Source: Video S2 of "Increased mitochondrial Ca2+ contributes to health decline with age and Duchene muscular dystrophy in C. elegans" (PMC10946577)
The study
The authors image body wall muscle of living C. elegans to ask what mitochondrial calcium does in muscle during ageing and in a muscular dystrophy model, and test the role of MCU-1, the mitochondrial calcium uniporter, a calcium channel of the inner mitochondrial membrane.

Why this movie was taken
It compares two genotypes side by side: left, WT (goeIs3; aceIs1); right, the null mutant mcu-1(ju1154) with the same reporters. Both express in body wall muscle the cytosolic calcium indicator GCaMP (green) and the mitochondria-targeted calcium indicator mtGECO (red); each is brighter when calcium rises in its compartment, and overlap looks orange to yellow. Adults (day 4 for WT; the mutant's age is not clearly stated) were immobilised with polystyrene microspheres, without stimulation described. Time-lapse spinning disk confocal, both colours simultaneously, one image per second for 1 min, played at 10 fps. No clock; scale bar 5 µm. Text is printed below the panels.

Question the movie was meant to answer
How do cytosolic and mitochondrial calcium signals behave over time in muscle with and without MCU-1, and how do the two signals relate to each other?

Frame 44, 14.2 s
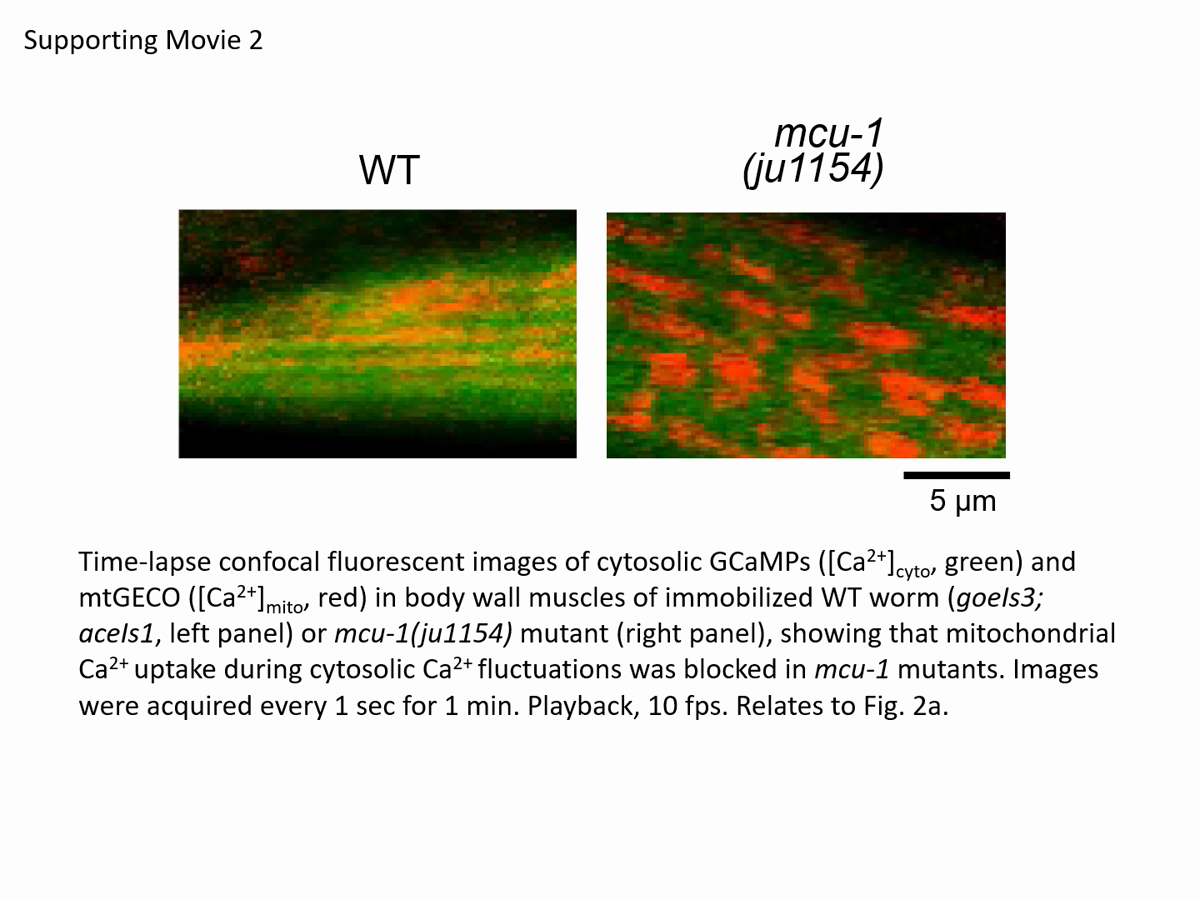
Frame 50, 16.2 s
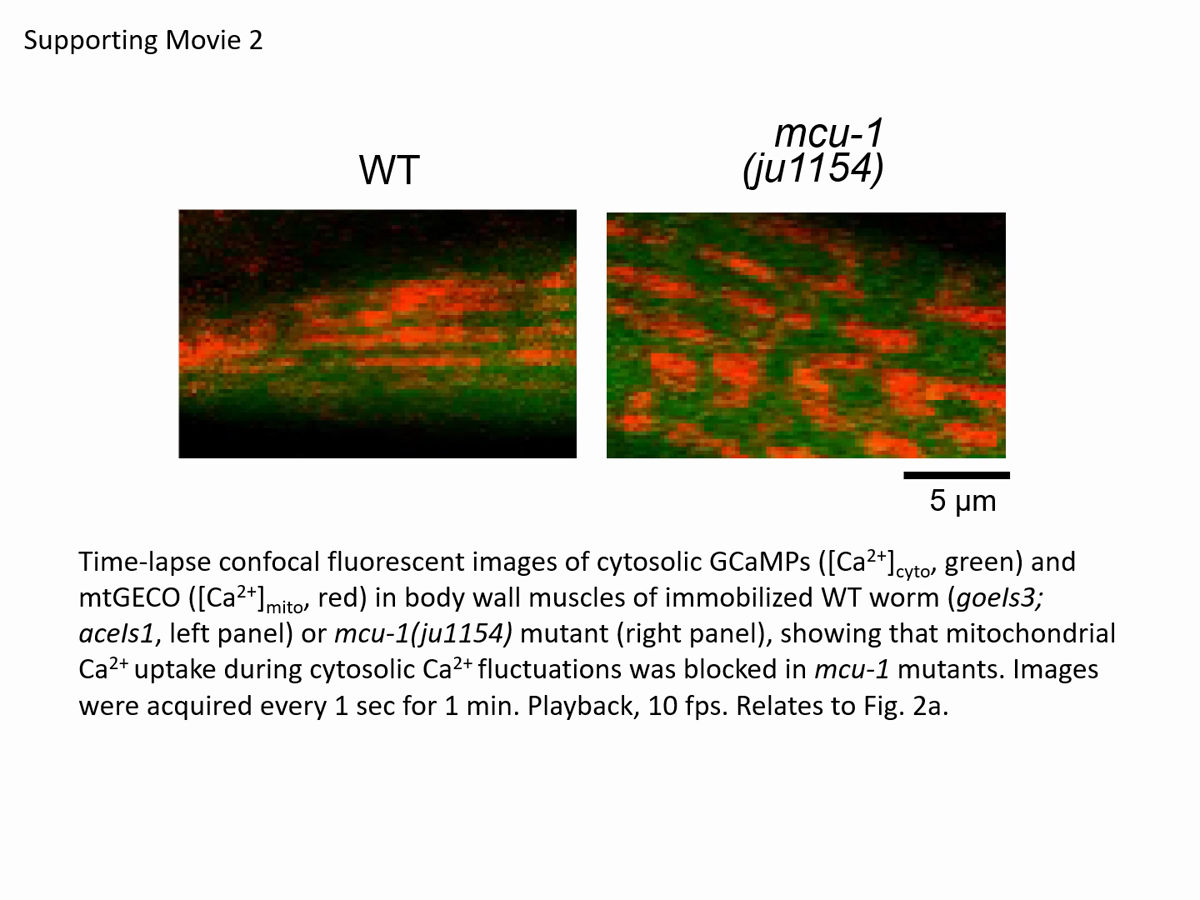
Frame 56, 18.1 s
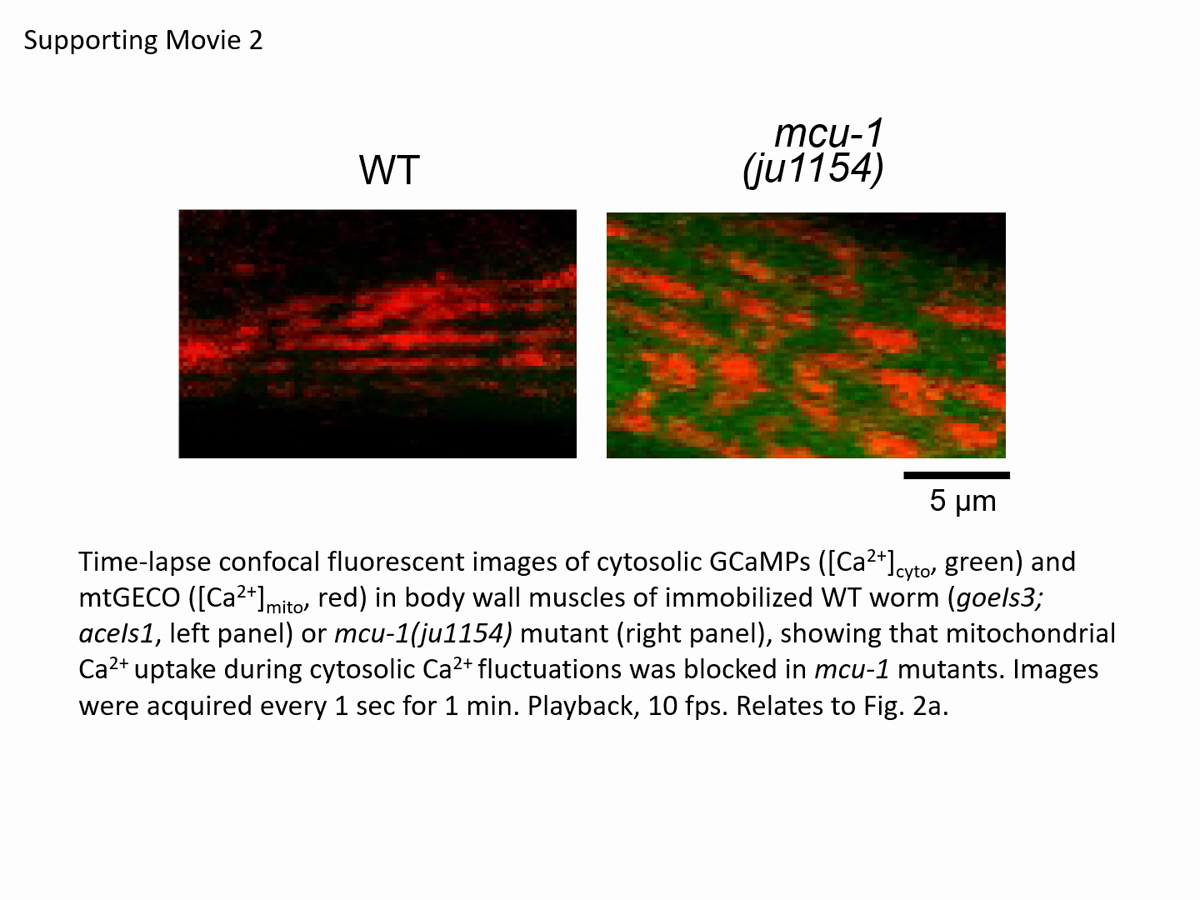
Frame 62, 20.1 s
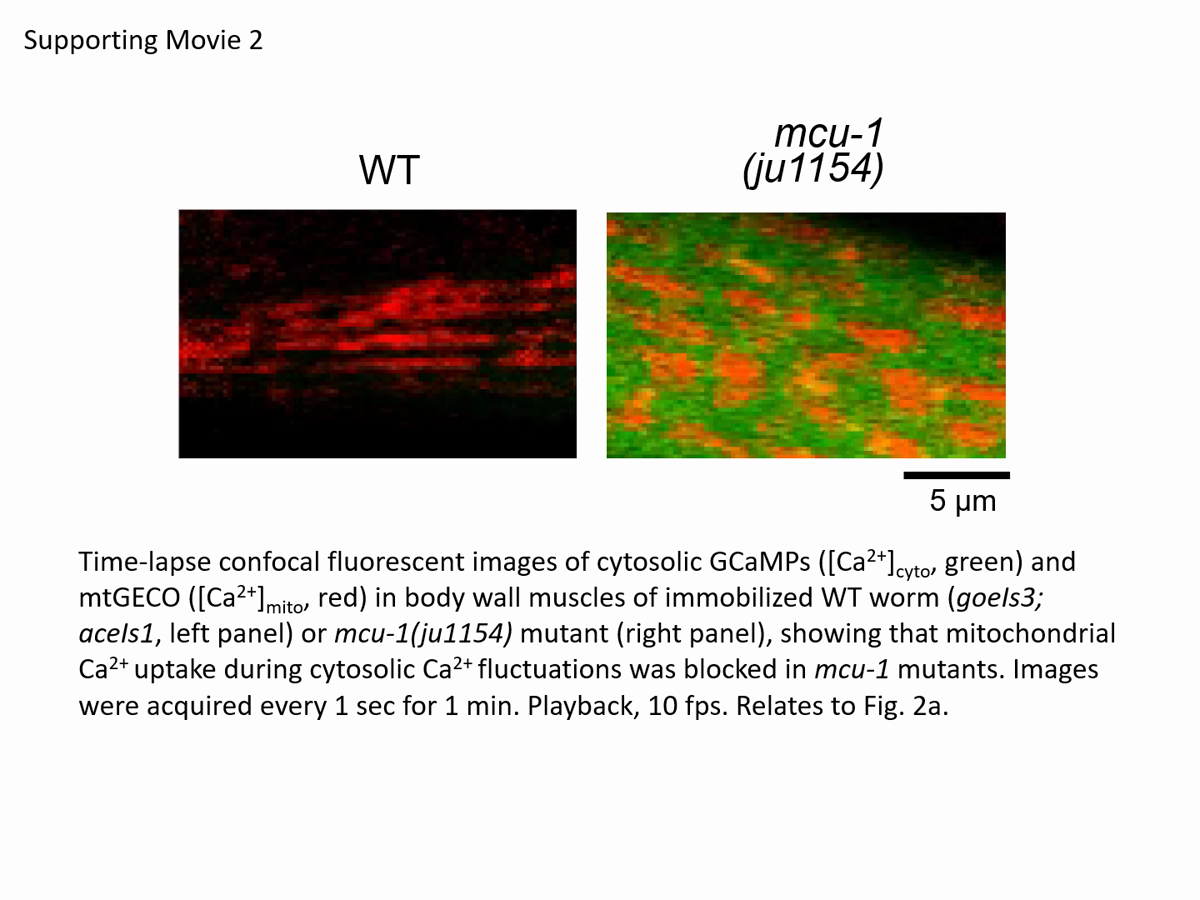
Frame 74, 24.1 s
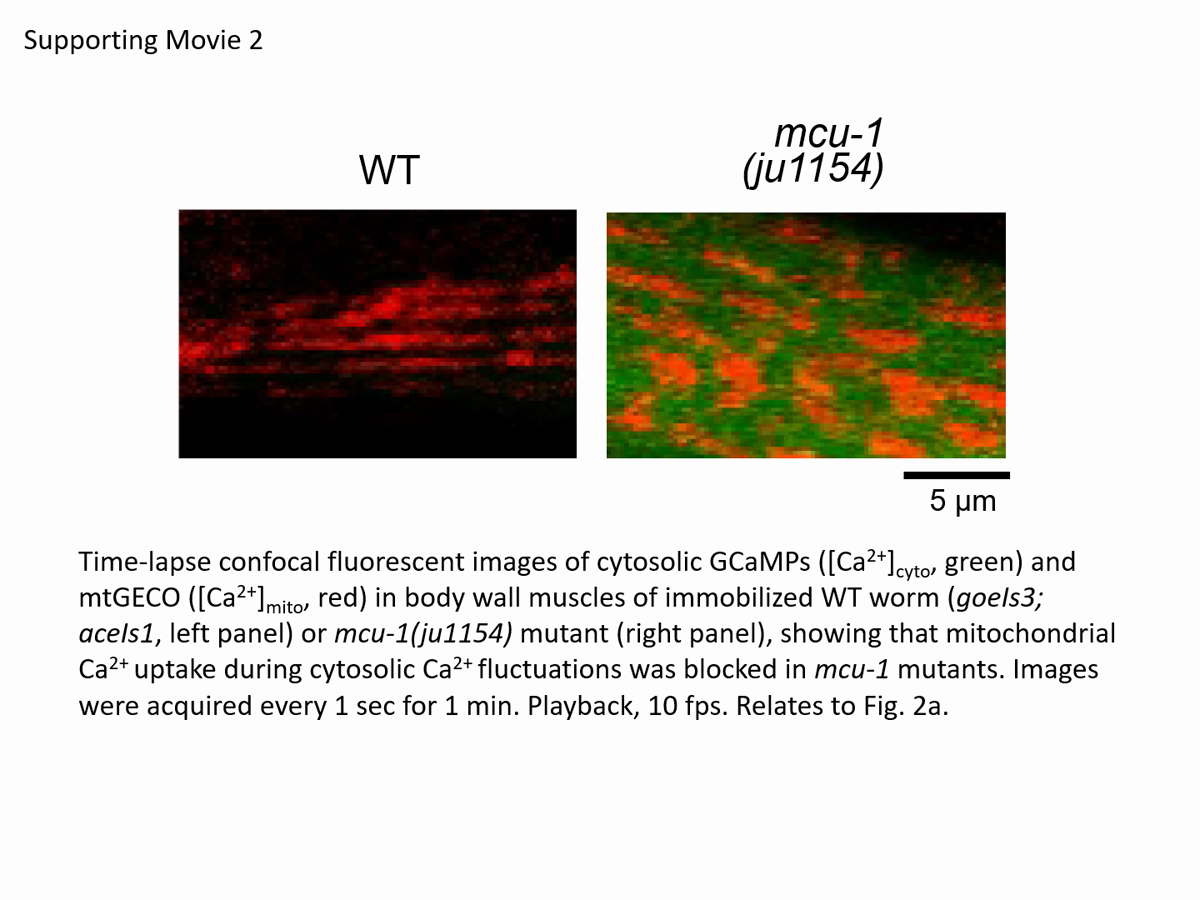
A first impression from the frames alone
WT matrix signal seems to keep growing while cytosolic calcium is flat or already falling. At onset, light over the WT mitochondria is dominated by GCaMP. One or two images later, with GCaMP similar or slightly lower, the strands look more dominated by mtGECO and stand out better. This is clearest from 29.0 to 30.7 s and from 46.2 to 47.8 s. GCaMP leak should stay constant or shrink over this interval, so an added mtGECO signal would separate uptake from leak before the cytosol empties. It would also mean the matrix fills over about a second or more instead of tracking the cytosol instantly. Slow mtGECO binding or further mitochondrial sliding could contribute. The impression comes from merged images.

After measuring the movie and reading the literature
Mitochondria keep filling while muscle calcium holds steady
In one recording of normal worm muscle, the mitochondrial calcium signal kept rising for about one more second after the surrounding calcium signal had levelled off in 2 of 3 complete calcium surges, and the paper's own Figure 2A already plots this.

Four tests that would settle this cannot be run on these files: a GCaMP-only leak control, raw channels, faster imaging and a second animal. What follows is one wild-type recording.

When a muscle cell contracts, calcium floods the cytosol and some enters mitochondria through MCU-1. The first reader thought the mitochondrial signal kept growing after the cytosolic one stopped. Green reporter leaks into the red channel, so the useful moment is when green is flat.

In 2 of 3 complete transients it is flat across two images (+1.5 and +1.8 units), and red over the mitochondria rises by 11.3 and 17.7, against a quiet change of -2.4 with SD 1.8. Leak of 0.3 to 0.4 predicts less than one unit. The whole-field sum agrees; tracking agrees but is poor at peak contraction. After the first transient red stays about 30 units up when green has nearly gone, of which leak explains about 3.

The third transient does not support the stronger claim. Raw red falls with green, corrected red is flat or slightly rising depending on leak, and the authors' trace peaks with GCaMP there. The Movie 4 wild-type panel suggests growth during the fall in two events, but with more clipping and from what is probably the same recording.

Controls agree with limits. None of 26 near-plateau pairs in mcu-1, Ru360 or Ru360-treated dys-1 shows a significant gain, but green was falling in 23, including all four mcu-1 pairs. One mcu-1 rise has slightly more red than leak predicts, without a lasting elevation. Movement was not measured in these panels.

Seen: extra red after green levels off. Untested: that it is calcium entry, and how long filling takes. Uptake fits best, at about 80%; a true filling time near one second is about even, since sampling at 1 Hz, probe delays and GCaMP kinetics all affect it.

The source text calls the signals synchronised, yet Figure 2A plots the sequence: in the first two transients the mitochondrial line is half way when GCaMP reaches its plateau and peaks one sample later. A delayed matrix rise is known in neurons; in muscle a cytosol-like rise with slower decay is known, with 20 to 30 ms in mouse fibres.

This is ordinary MCU-1-dependent uptake, already plotted, seen through a leaky two-colour image. Two cautions remain useful: raw red overstates uptake because of leak, and Movies 2 and 4 probably share one wild-type recording.

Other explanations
1. GCaMP bleed-through alone, 3%: bleed is real and is much of the first red jump, but green changes too little on the plateau and red outlasts it.
2. Contraction packing or focus shift as sole cause, 9%: shape changes are large at peak and tracking is poor there; but whole-field red also rises in 2 of 3 events and red stays high after relaxation. Movement in the control panels was not measured.
3. Slow mtGECO response as main cause of the lag, 15%: the probe has Kd 12 uM; low affinity usually means fast release (established knowledge). Not tested in vivo here. It shifts timing and does not create the gain.
4. Sampling phase or slow GCaMP setting the size of the lag, 30%: at 1 Hz the lag is only loosely bounded, and flat GCaMP need not mean flat calcium.
5. Photoactivation or pH, 4%: not tested; constant illumination and time-locking to transients argue against photoactivation.
Rivals 3 and 4 concern timing and can coexist with real uptake.

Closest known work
Nearest: PMC10946577 (opened; source), where the lag is visible in Fig. 2A but described only as synchronised. New here: only the leak-checked measurement and a statement of it.
PMC9604040 (opened in passages): hippocampal neurons; delayed mitochondrial rise, matrix still high as the cytosol falls. Different cell.
PMC9297197 (opened in passages; review): muscle matrix calcium follows cytosol with fast rise and slow fall.
PMC6862566 (opened in passages): zebrafish muscle; similar rise, slower decay; onset delay could not be measured.
PMC3789688 (opened in passages): mouse FDB fibres; 20 to 30 ms rise.
PMC7696937 (opened in passages): C. elegans pharynx follows beats near 1 Hz and small oscillations persist without MCU.
PMC4214425 (opened in passages): the probe.

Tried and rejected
Bleed-only account: rejected from plateau pairs and post-transient red. Duplicate or spliced images at the events: none seen. Clipping: small in Movie 2 and would hide gain. Movie 4 WT as a replicate: rejected. Growth during green decline: depends on leak in Movie 2, so not claimed. Calling all control pairs 'flat': withdrawn, since green was falling in 23 of 26. Failed runs: checks, redone in 3, 22 and 32.

